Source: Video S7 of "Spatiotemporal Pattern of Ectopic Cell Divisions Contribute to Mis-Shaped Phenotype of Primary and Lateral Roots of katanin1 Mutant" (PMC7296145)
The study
The authors use long-term light-sheet fluorescence microscopy of living, intact seedlings to follow where, when and in which orientation root cells divide. They compare wild-type plants with mutants lacking KATANIN1, a protein that severs microtubules.

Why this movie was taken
It is the wild-type (Col-0) recording of a growing primary root; a matching movie shows the ktn1-2 mutant. The plant stably expresses GFP-TUA6 (green), a tubulin marker that labels microtubules, including the arrays of dividing cells. Single panel, no treatment. Images were taken every 5 min for 3 h 15 min (40 frames) with a 20x objective at 22°C; the methods describe movies as maximum intensity projections of z-stacks. The caption says the movie is stabilized to the y-axis; the black areas at the top or bottom of frames are probably a product of this alignment, not part of the sample. No clock or scale bar is visible in the frames supplied.

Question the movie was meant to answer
Where and when do cells divide in the tip of a growing wild-type root, and how are the divisions arranged in time and space?

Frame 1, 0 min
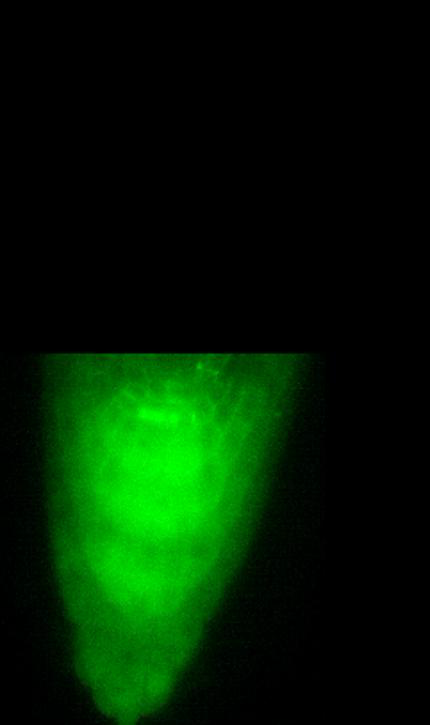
This is the growing tip of an Arabidopsis primary root, where initials around the quiescent centre feed new cells shootward into the meristem and tipward into the protective root cap. GFP-TUA6 is built into the microtubules, so each cell's skeleton also reports its place in the cell cycle. In plant cells generally, cortical microtubules guide wall building during interphase. They then gather into a preprophase band that marks the future division plane, give way to the spindle, and finally form the phragmoplast, which builds the new cross wall. Divisions transverse to the root axis lengthen cell files, while longitudinal ones add files. The recording asks where, when and in which orientation wild-type cells do this, as the reference for roots lacking the severing enzyme KATANIN1.

The strongest tubulin glow probably fills the columella, the central root cap, not the meristem. In the study's optical sections of what appears to be the same root (Video S1), cap cells fill this dome, and the files converge at its shootward edge, roughly 110 µm from the tip, where the quiescent centre and initials must lie. The meristem proper begins there and is mostly still out of view. Among the columella initials, one compact bar lies across the root axis, either a division array or cortical microtubules along cross walls; only its later behaviour can tell. No division can yet be followed.

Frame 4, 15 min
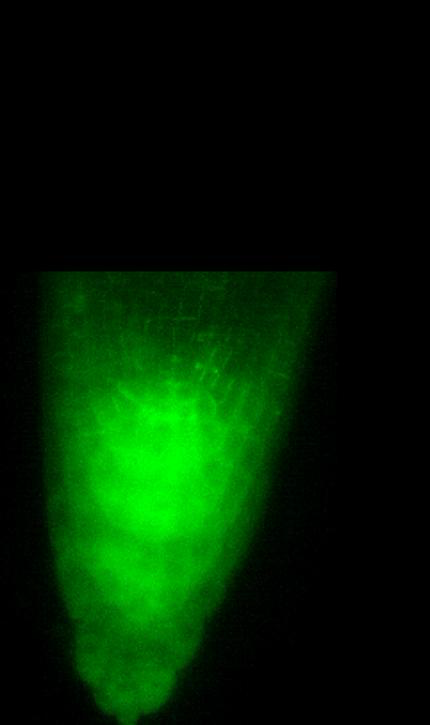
The cells at the level of the columella initials show no clear division yet. Their transverse bar stands about 30% above its surroundings at 0 min, with brighter spots toward its ends by 5 min, and falls to about 15% by 10 to 15 min. It neither splits into two spots nor spreads outward. In plant cells generally, a finishing phragmoplast clears behind an expanding edge, so a row of cortical microtubules along cross walls, drifting out of focus, explains this at least as well. The new wall of any division would itself be unlabelled.

Meanwhile the root advances by about 9 µm every 5 min, bringing older, shootward tissue into view. Landmarks beside the dome, such as paired tubulin spots, barely change their distance from the tip, so most of the thrust must come from faster-elongating cells farther shootward, while the meristem supplies new cells. In the newly exposed tissue, a thin transverse line persists from 10 to 15 min, possibly cortical microtubules or a cell boundary; it is too faint to call a division.

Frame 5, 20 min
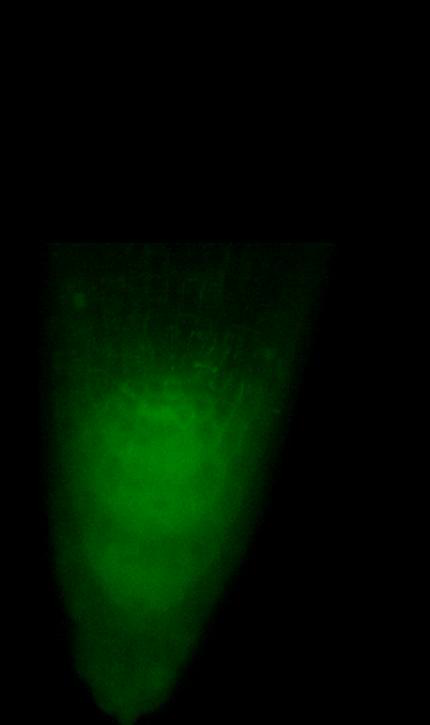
One outer cell in the early meristem has probably entered mitosis. Near the root's flank, where only a faint patch lay at 15 min, tubulin is now gathered into a compact body slightly longer along the root axis than across it, as a young spindle would be. It stands out although signal falls to less than half throughout the cap, meristem and older tissue together. That uniform drop most likely comes from illumination or display scaling rather than microtubule loss. Real depolymerization would probably erase filaments while leaving diffuse tubulin, yet fine strands persist and the layout is unchanged.

The transverse bar at the level of the columella initials is visible again in the same place, which favours cortical microtubules along lasting cross walls over a division that has finished.

More shootward tissue comes into view, while the paired tubulin spots beside the dome keep their distance from the tip, again suggesting little stretching of the tip itself. A short transverse streak now seems to link these spots. It could be a preprophase band or phragmoplast in one cell, or overlapping cortical microtubules.

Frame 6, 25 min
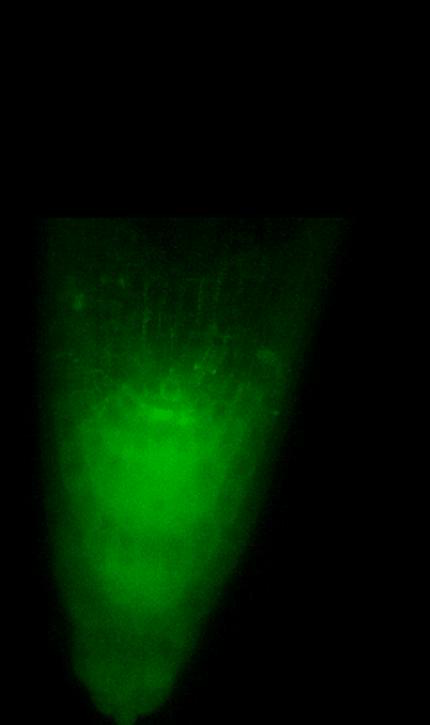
The outer cell near the flank is probably holding a spindle: its compact tubulin body keeps its place and is now about 4 µm wide and 6 µm long, pointing along the root axis, as expected before a transverse division. A fainter patch lies just shootward of it.

Signal rises again across cap, meristem and older tissue together, with the same structures in place, which supports an imaging change behind the 20 min dimming.

At the level of the columella initials, two short, slightly offset transverse bars now stand out. Because a bar lay at the same distance from the tip at 0 min and again at 20 min, they are probably cortical microtubules along the cross walls of small neighbouring cells, although division arrays in adjacent files remain possible.

The streak joining the paired spots fades, leaving two spots that have not moved apart. That argues against an expanding phragmoplast; a preprophase band seen edge-on, brightest at the two cell sides, would fit, but so would unrelated cortical microtubules.

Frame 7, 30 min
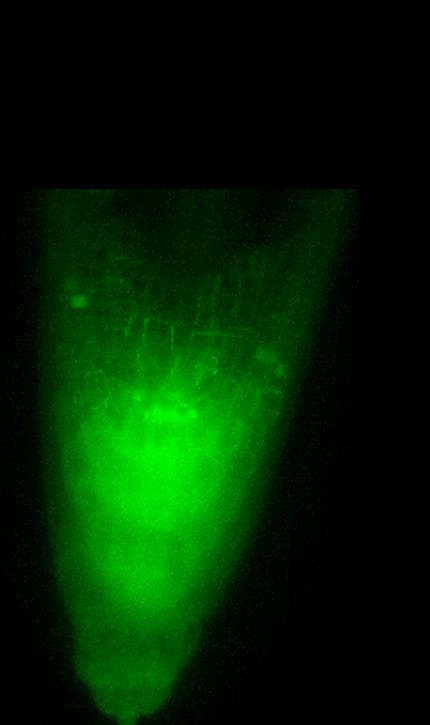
The outer cell near the flank has probably passed from spindle to young phragmoplast and begun a transverse division. Its tubulin body, elongated along the root axis at 25 min, is now a bright block wider across the axis than along it, in the same place. Such a quarter turn in shape is expected when a spindle gives way to the two facing microtubule sets of a phragmoplast.

At the level of the columella initials, the two offset bars now form an almost continuous transverse row, with a bright spot at one end. The row's distance from the tip has not changed and it does not spread outward, so cortical microtubules along cross walls still seem likelier than expanding phragmoplasts.

Beside the dome, the paired spots give way to a small curved strand. This may be rearranging cortical microtubules, or an early step toward mitosis in that cell.

Fine longitudinal strands and a thin transverse line also stand out in the meristem. Because signal rises throughout the root, better illumination or focus probably explains much of this, rather than new polymerization. Growth continues, exposing more shootward tissue.

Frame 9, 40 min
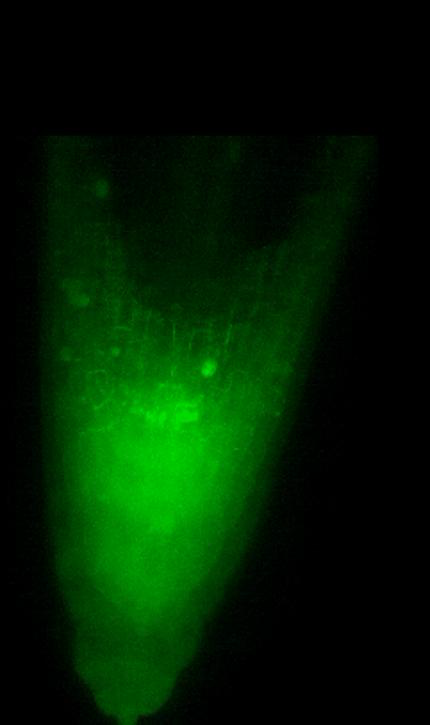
Several meristem cells are now dividing, out of step. In a file just shootward of the initials, the small curved tubulin strand of 30 min is replaced by a compact oblique body at 35 min, which is rounder and brighter by 40 min even as the cap dims, so better illumination alone cannot explain it. Rapid gathering of microtubules into a spindle would fit, with a young phragmoplast as the alternative.

The outer cell near the flank keeps its transverse block at 35 min and fades to a dim transverse strip by 40 min. This is probably a phragmoplast disassembling as the new wall nears completion, although its rim is not resolved. Just shootward, a second rounded body appears at 35 min and blurs by 40 min. Farther shootward on the same flank, another cell gathers a diffuse patch at 35 min into a compact body at 40 min, probably entering mitosis.

At the level of the columella initials, the row breaks into short, staggered bars. None widens steadily, so cortical microtubules along cross walls remain the likelier reading.

Continuing growth exposes more of the meristem, while these cells keep their distance from the tip.

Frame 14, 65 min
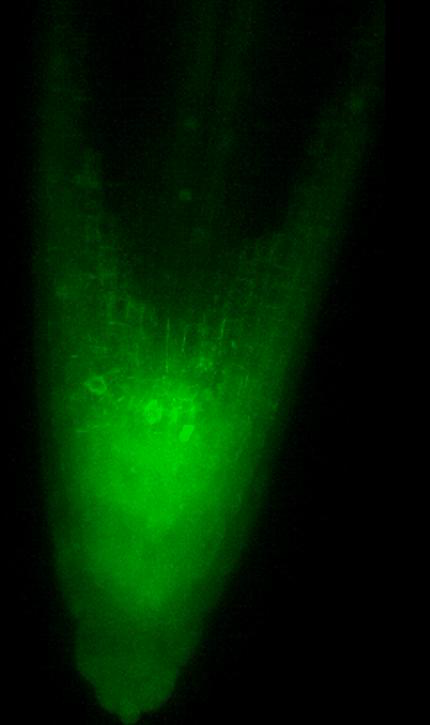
Two meristem cells on opposite sides of the root probably complete transverse divisions almost in step. In the cell just shootward of the initials, the tubulin body lengthens along the root axis at 45 min, as a spindle would, then shortens into a transverse block by 50 min. It opens into two side-by-side spots, about 4 µm apart at 55 min and 5 µm at 60 min, which largely fade by 65 min. An expanding phragmoplast ring seen edge-on explains this well, its microtubules persisting only at the growing rim of the new wall. The cell far shootward in the opposite flank repeats these steps in the same frames: an elongated body at 45 min, a transverse block at 50 min, a wide, paired array at 60 min, and little left by 65 min.

Nearer the initials on that flank, another cell gathers tubulin from 50 min into a bright disc at 60 min, then a hollow ring at 65 min. This is probably a phragmoplast seen face-on, implying a wall that runs along the root axis. Whether it adds a layer or a file depends on the cell's depth, which the projection hides; perinuclear microtubules are the alternative.

Among the columella initials, a rounded body and an oblique one stand out at 65 min, probably further cells entering mitosis.

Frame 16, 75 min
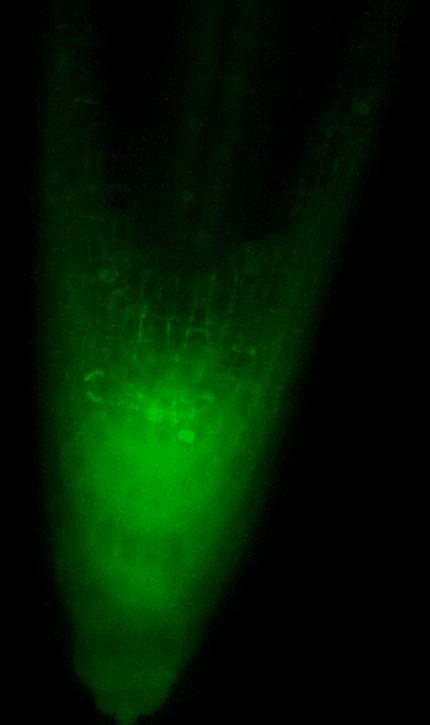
The outer cell toward one flank is probably finishing a longitudinal division, close to where the shared initials of epidermis and lateral root cap lie. Its closed tubulin ring widens and opens on its inner side by 70 min, and by 75 min only two separated arcs remain, one shootward and one tipward. This favours a face-on phragmoplast over perinuclear microtubules: the ring grows outward, and its microtubules probably disassemble first where the new wall meets the nearer side walls, while the arcs keep building toward the cell's ends.

Among the columella initials, the oblique body becomes longer and narrower by 70 min, then a short, broad transverse block by 75 min. It repeats the sequence seen in the meristem, so this cell has probably passed from spindle to young phragmoplast and begun a roughly transverse division, which would lengthen a columella file. The rounded body beside it compacts, then blurs, leaving its stage unclear.

Divisions in both orientations thus probably overlap in time. Farther shootward, tubulin strands outline a cell corner to corner, more likely cortical microtubules than a new division.

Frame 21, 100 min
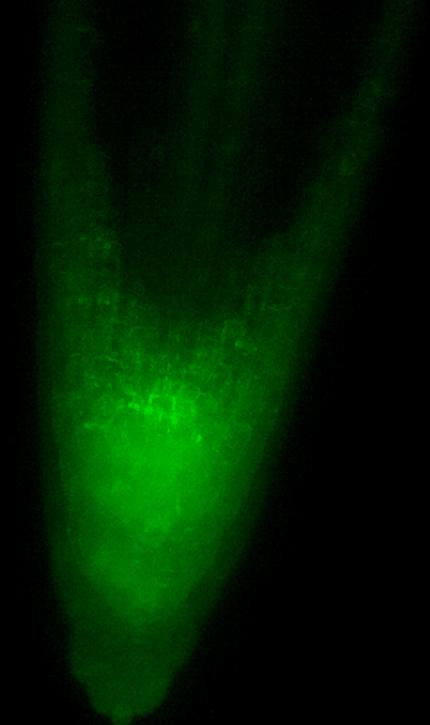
Two neighbouring cells at the level of the columella initials are probably building new transverse walls, slightly out of step. In the cell that held a short block at 75 min, two side-by-side tubulin spots appear by 80 min and move apart, from about 4 µm to about 8 µm by 90 min, then hold that distance and nearly vanish by 100 min. This fits an edge-on phragmoplast whose rim reaches the side walls within about 20 minutes, although the inner spot brightens enough around 90 min that an overlapping cell may contribute.

The rounded body beside it was probably a mitotic cell after all: it sharpens at 80 min, broadens transversely by 85–95 min, then breaks up, as expected of a spindle followed by a phragmoplast.

The outer cell's arcs shrink, the tipward one first, and are gone by 90 min, so its longitudinal division has probably finished. By 100 min, strands outline small box-like cells at the initials, probably cortical microtubules, though the visible outer tissue also recedes tipward, so a shift in imaged depth may contribute. In the flank, two short transverse rows of spots emerge, their stage not yet clear.

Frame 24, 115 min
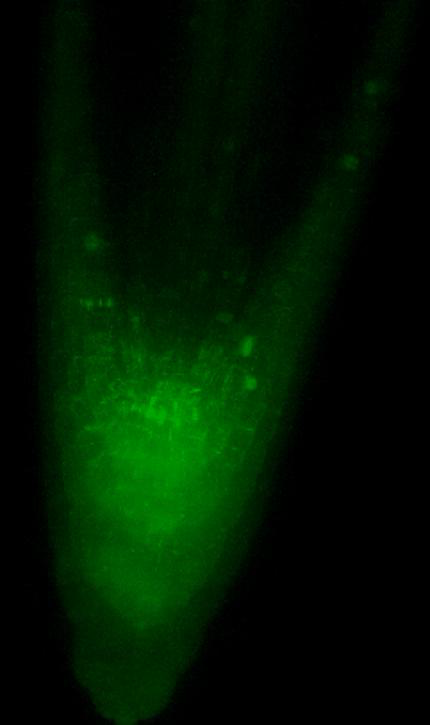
Several meristem cells shootward of the initials probably enter mitosis within the same 15 minutes. Near one flank, a cell gathers diffuse tubulin at 105 min into a compact patch at 110 min. By 115 min this is a bright body elongated along the root axis, as expected of a spindle preceding a transverse division. Just tipward, a second body emerges faintly at 110 min and stands out by 115 min, its stage still unclear.

On the opposite flank, paired tubulin spots at 105–110 min give way to one rounded body between them. This would fit a preprophase band, seen edge-on as two bright cell sides, replaced by a spindle. Nearby, a transverse row of spots persists without widening, its main pair still about 6 µm apart, so it is more likely one or more preprophase bands than an expanding phragmoplast.

Two cells farther shootward also brighten progressively, so mitotic candidates extend through the part of the meristem in view. The cap dome dims slightly, so brighter illumination cannot explain them, though changing imaging depth may have exposed some. The box-like strands at the initials persist without a clear new division.

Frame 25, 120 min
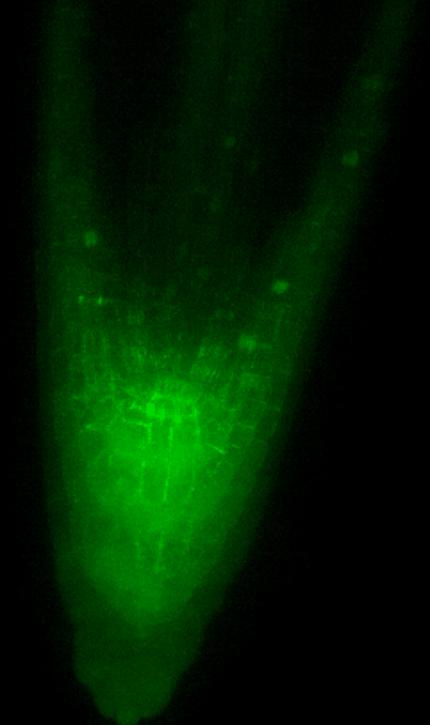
The cell near one flank has probably gone from spindle to young phragmoplast in these five minutes: its tubulin body, elongated along the root axis at 115 min, is now a shorter, broader block across it, as expected for a transverse division. The body just tipward spreads into a dim, wide patch, so its stage stays unclear. Farther shootward on this flank, another cell now holds a compact tubulin body where only a faint outline lay before. It is slightly wider across the root than along it, so a young phragmoplast or an obliquely seen spindle would fit.

On the opposite flank, the rounded body sharpens without forming a plate, so that cell is probably still in mitosis. The nearby row resolves into two spots joined by a thin line, still about 6 µm apart. An expanding phragmoplast should have widened by now, so this is probably a preprophase band seen edge-on, its ring brightest at the two cell sides.

In the columella, long tubulin lines now trace files through several cap cells. They are probably cortical microtubules along side walls; their simultaneous appearance with general brightening suggests better focus or a changed imaging depth, not sudden longitudinal divisions.

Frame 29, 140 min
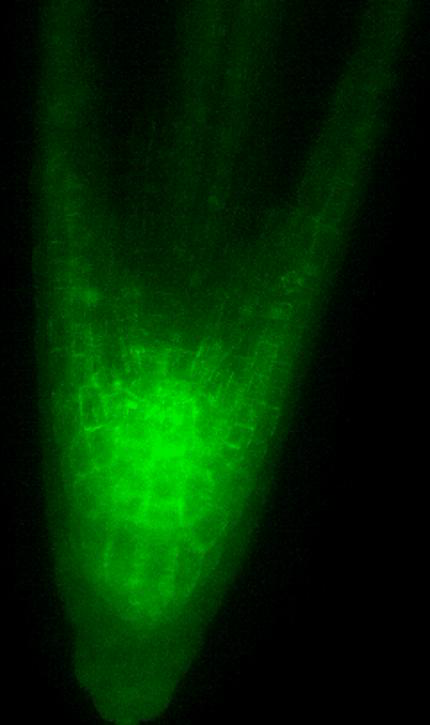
Two outer meristem cells, one on each flank, are probably preparing to divide. In the shootward cell on one flank, the compact body dims by 125 min. Two spots stand in about the same place at 130 min and stay 5–6 µm apart through 140 min, when scattered spots join them into a broken ring. Because they do not separate, they fit a preprophase band seen edge-on, perhaps in an overlapping cell, better than a widening phragmoplast. The block tipward of it, in the cell that had begun a transverse division, is gone by 125 min without visibly opening, so its completion is unproven.

On the opposite flank, the two spots hold their spacing and fade by 130 min, and a compact body lies in their place by 140 min. A preprophase band giving way to perinuclear microtubules or a spindle would fit. The rounded body shootward of it fades without a visible plate.

The long columella lines change by 125 min, while broad, box-like cells in columns emerge in the cap. This supports a changed imaging depth, which could also hide mitotic cells. A lasting transverse bar beside the dome is probably cortical microtubules at a lateral root cap boundary.

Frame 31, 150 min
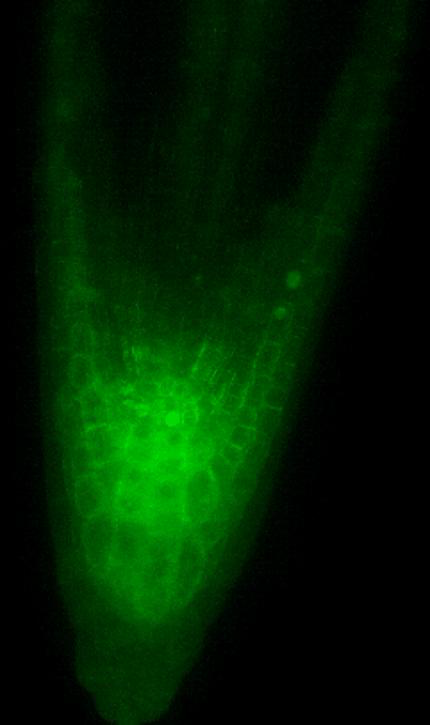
The outer cell on one flank has probably moved from preprophase band to spindle. Midway between the paired spots of 140 min, a compact body elongated along the root axis lies at 145 min, about 5 µm wide and 7 µm long, and is slightly shorter by 150 min. In plant cells generally, the spindle forms across the plane that the band marked, so a transverse division should follow. Just tipward, a smaller patch also condenses, its stage unclear. The opposite flank's body has dimmed to a faint patch.

At the level of the columella initials, a bright disc stands out by 150 min where only a tangle of strands lay at 145 min. It appears while the surrounding cap dims, so brightening cannot explain it. It is probably a spindle or a phragmoplast seen face-on. Toward one side, a rounded body brightens at 145 min and breaks up by 150 min, its identity unresolved.

Short transverse lines in both flanks persist without opening, favouring cortical microtubules along existing cross walls. Dark round centres in many root cap cells are probably interphase nuclei, which exclude tubulin.

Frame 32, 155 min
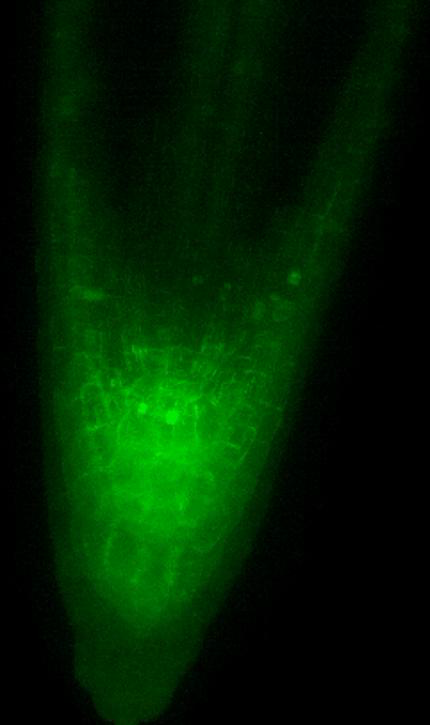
Two neighbouring cells at the level of the columella initials are now probably in mitosis together. The disc seen at 150 min persists almost unchanged in place and size, neither hollowing nor widening. That slightly favours a spindle over an expanding face-on phragmoplast, though five minutes is short. Beside it, a smaller tubulin body now stands out where short oblique strands lay before, as expected if a cell gathers its microtubules into a spindle, although an array in another layer could also have come into view.

In the meristem, the flank cell's body remains compact and forms no plate, so it is probably still in mitosis. The smaller patch just tipward gives way to two dim, broader bodies, their stage unclear. On the opposite flank, the faint patch sharpens into a transverse bar about 10 µm across, probably a young phragmoplast seen edge-on. It lies where a band-like pair of spots stood until 125 min, as expected if that band marked this division plane.

The dark nuclei and box-like cap outlines fade while fine strands sharpen nearby, so the imaged depth has probably shifted again.

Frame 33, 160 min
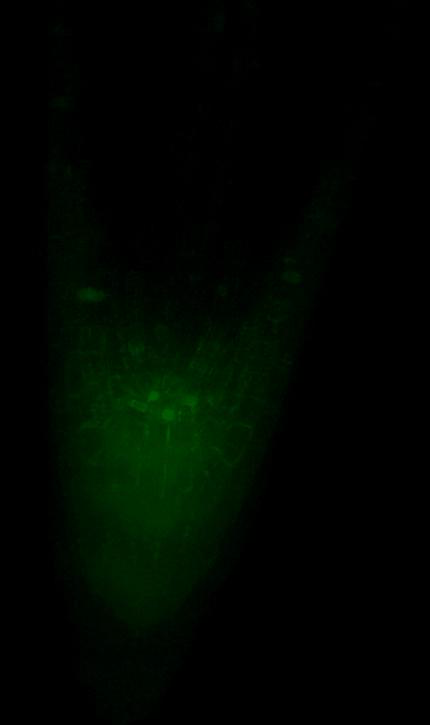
At least three cells at the level of the columella initials are now probably in mitosis or cytokinesis together. The larger tubulin body holds its place and roundness, so it still shows no plate. Where the smaller body lay at 155 min, there is now a short oblique bar, about 7 µm long, with two parallel edges. This would fit a spindle giving way to a young phragmoplast, whose two microtubule sets face each other across the forming wall. A rounded body just shootward of it and another toward the opposite side also stand out, probably further mitotic cells.

In the meristem, the flank cell's body, elongated along the root axis at 145 min, is now clearly wider across the axis than along it. It has probably become a young phragmoplast, beginning the transverse division that its earlier band predicted. On the opposite flank, the transverse bar persists without opening, compatible with a young phragmoplast.

Signal drops to about 30% throughout the tip while these arrays remain, so the dimming is probably from imaging, not microtubule loss, and may hide fainter cortical microtubules.

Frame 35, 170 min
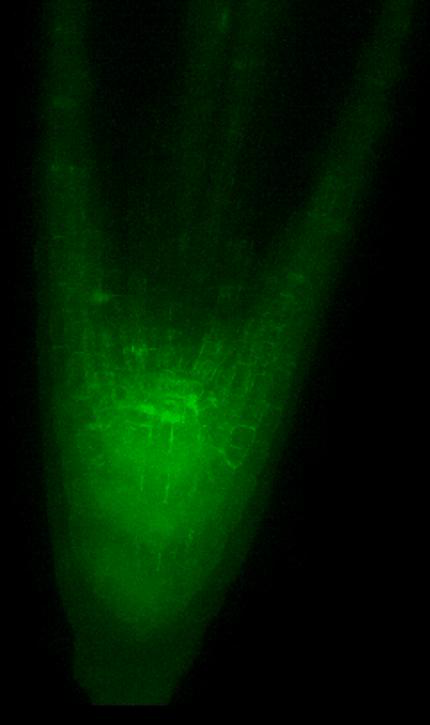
A cell at the level of the columella initials has probably passed from spindle to young phragmoplast, beginning a roughly transverse division. Its tubulin disc, round from 150 to 160 min, becomes a transverse block by 165 min and a broader, ragged one, about 8 µm across, by 170 min. The neighbouring oblique array keeps its length of about 7 µm, so it shows no expansion, while the rounded body just shootward shrinks to a spot and disappears without showing a plate. Toward the opposite side, another bright body becomes an irregular cluster by 170 min, its stage unclear. Neighbouring cap-forming cells thus divide nearly together.

In the meristem, both flank divisions are probably finishing. One flank's transverse bar shrinks to a spot at its inner end, the new wall perhaps reaching the outer side first; the opposite flank's transverse body thins to a faint bar. Far shootward in the first flank, a row of spots at 165 min resolves into two about 6 µm apart at 170 min, possibly a preprophase band in another outer cell.

Signal rises throughout the root, so the sharper outlines and lines along files probably reflect better imaging rather than new microtubules.

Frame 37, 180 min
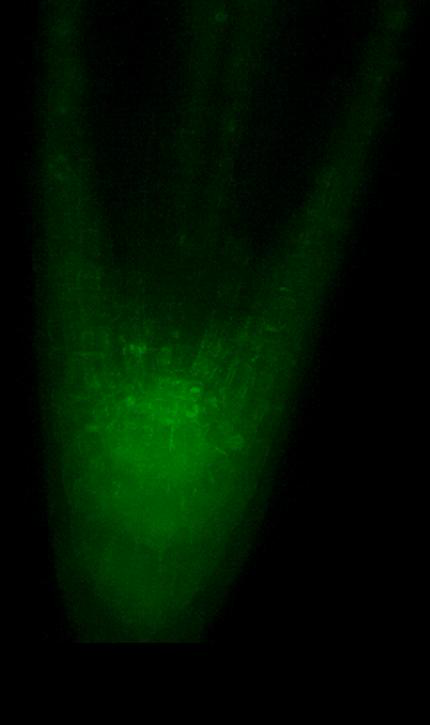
Two cells at the level of the columella initials have probably nearly finished cytokinesis. The central transverse block and the neighbouring oblique array blur into a network by 175 min as signal rises, and by 180 min only faint traces remain among still-distinct arrays. Loss of phragmoplast microtubules on finishing a wall would explain this, although I did not see either block open into two spots. Toward one side, the irregular cluster gives way to a compact transverse body and a curved one tipward of it. These may be arrays in neighbouring cells, or parts of a tilted phragmoplast.

Nearer the flank, a cell outlined by cortical microtubules at 170 min, probably in the lateral root cap, loses most of this outline, and a compact, faintly fibrous body lies within it by 180 min. Entry into mitosis would fit, but a shift in imaged depth remains possible.

In the meristem, the flank cell's remaining spot is gone by 175 min, supporting completed cytokinesis. Farther shootward on that flank, the two spots still stand 5–6 µm apart at 175 min, then several spots surround a darker centre at 180 min, as a preprophase band followed by perinuclear microtubules would appear.

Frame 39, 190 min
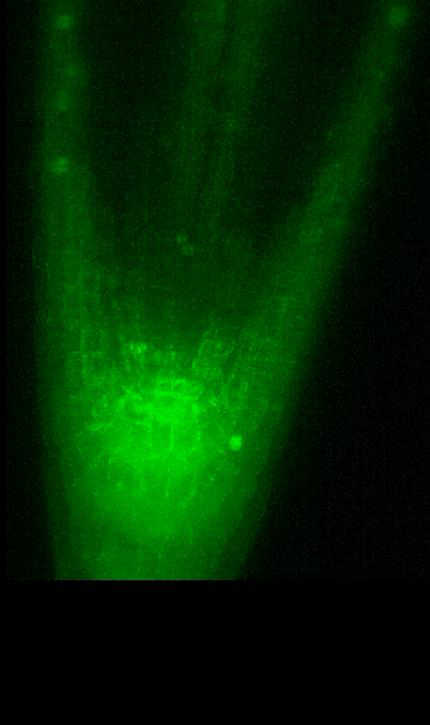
A cell beside the columella, probably in the lateral root cap, appears to be assembling its spindle, which supports the 180 min suggestion that it was entering mitosis. Its faint, fibrous tubulin body becomes a sharp, rounded disc by 185 min while the surrounding cap stays dim, then a brighter body slightly elongated along the root axis by 190 min. This fits perinuclear microtubules condensing into a spindle, with a transverse division likely to follow, though no plate is visible yet.

Far shootward in one flank of the meristem, the spots that surrounded a darker centre at 180 min become a compact body elongated along the root axis at 185 min and a rounder one at 190 min, so this outer cell has probably formed its spindle.

Among the columella initials, the transverse and curved bodies persist at 185 min as compact, separate arrays. By 190 min they are lost in a network of strands and file-long lines. The whole root brightens then, so imaging may mask them, and completed cytokinesis cannot be claimed.

Near the centre of the meristem, one tubulin spot at 185 min becomes two by 190 min, possibly a division in the central cylinder. Growth continues steadily, carrying the cap out of the imaged field.

